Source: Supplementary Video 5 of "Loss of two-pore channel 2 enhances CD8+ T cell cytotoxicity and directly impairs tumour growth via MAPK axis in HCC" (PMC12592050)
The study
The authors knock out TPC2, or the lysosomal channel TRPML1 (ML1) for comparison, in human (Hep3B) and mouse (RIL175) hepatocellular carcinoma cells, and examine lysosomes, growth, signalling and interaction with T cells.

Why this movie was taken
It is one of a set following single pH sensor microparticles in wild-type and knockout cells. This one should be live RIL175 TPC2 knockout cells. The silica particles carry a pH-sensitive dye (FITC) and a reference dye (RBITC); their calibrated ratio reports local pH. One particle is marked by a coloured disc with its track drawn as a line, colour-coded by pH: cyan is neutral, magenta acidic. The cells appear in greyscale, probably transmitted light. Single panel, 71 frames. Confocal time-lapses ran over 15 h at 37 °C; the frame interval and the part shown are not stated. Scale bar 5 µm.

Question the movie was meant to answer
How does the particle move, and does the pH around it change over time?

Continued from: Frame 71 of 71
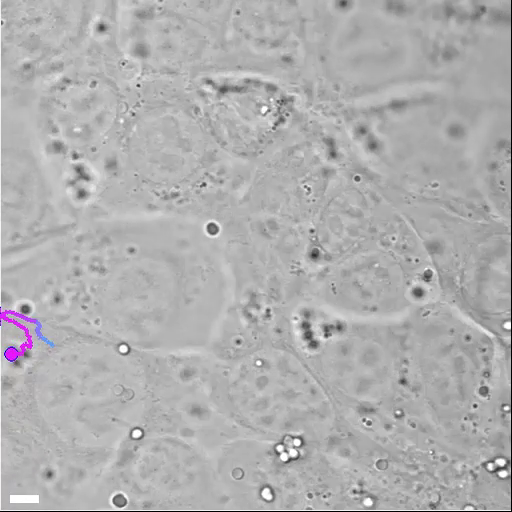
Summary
Liver cancer cells, here probably lacking TPC2, generally take up silica particles into vesicles. V-ATPase acidifies these as they mature and fuse with lysosomes, and motors or cell movement carry them. Other particles appeared on the sheet in frames 4–5, probably settling from the medium, but uptake itself was not seen. Times are in frames because the interval is not stated.

The marked particle began over a nucleus, about 29% of the way from the neutral to the acidic end of the scale (frame 1). Its reading moved steadily to 47% by frame 10, jumped from 57% to 72% between frames 18 and 19, and reached 82% by frame 25. The particle meanwhile moved to the edge of the field. It lingered there, poorly tested (about frames 23–38), returned to the nuclear rim by frame 42, then wandered slowly nearby. Its reading crept up to about 91% by frame 61 and stayed there.

The sheet rearranged around it. Cells slid collectively, strongly around frames 43–47 and again late, while the particle often stayed behind or moved the other way. Three cells probably divided: their furrows appeared in frames 22, 54 (partly outside the field) and 57. The first and third showed their daughters flattening afterwards.

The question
The movie answers this partly. The particle moves irregularly, with slow bending steps, one faster outward run (frames 19–25), a reversal (frames 38–42) and later small shifts. Cell movement explains some of this; motor transport is possible but unproven. The pH around it does change: it falls from the first frames, most sharply at frame 19, then drifts slightly more acidic to about frame 61, with no visible recovery. Frames 1, 10, 19, 25, 42 and 71 show this best. Confidence is limited by tracking at the field's edge, crowding by other particles and a colour scale without pH values. In the companion wild-type RIL175 movie (Supplementary Video 4) one particle starts at about 46% of the scale and ends near 90%, so both end at a similar colour. One particle each, with unknown uptake times and frame intervals, cannot show whether TPC2 loss changes the rate or extent.

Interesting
1. One daughter of the upper division received most visible granules and at least two particles (frame 58). Unequal inheritance could make sister cells differ in lysosomal load. The imbalance in this plane is fairly clear, but one division cannot show a bias. Test: count labelled lysosomes and particles in 3D through many divisions, in wild-type and knockout cells.

2. The acidic particle moved against the nearby nucleus and its overlying particles (frames 55 and 70). It may sit in an overlapping cell, or be tethered to cortex or microtubules. Around frame 54 the host nucleus jumped toward a dividing neighbour, which may have pulled it. The opposite motion is moderately certain, the cause uncertain. Test: membrane and microtubule labels in 3D, then brief nocodazole.

3. Five particles near the centre stayed packed together as they travelled, to the end of the movie, whereas the marked particle and its neighbour parted from about 2 to 5 µm in two frames (45–47). Some particles may share a vacuole or have arrived stuck together, while others travel separately; focus changes leave me only moderately confident. Test: LAMP1 labelling with fast 3D imaging.

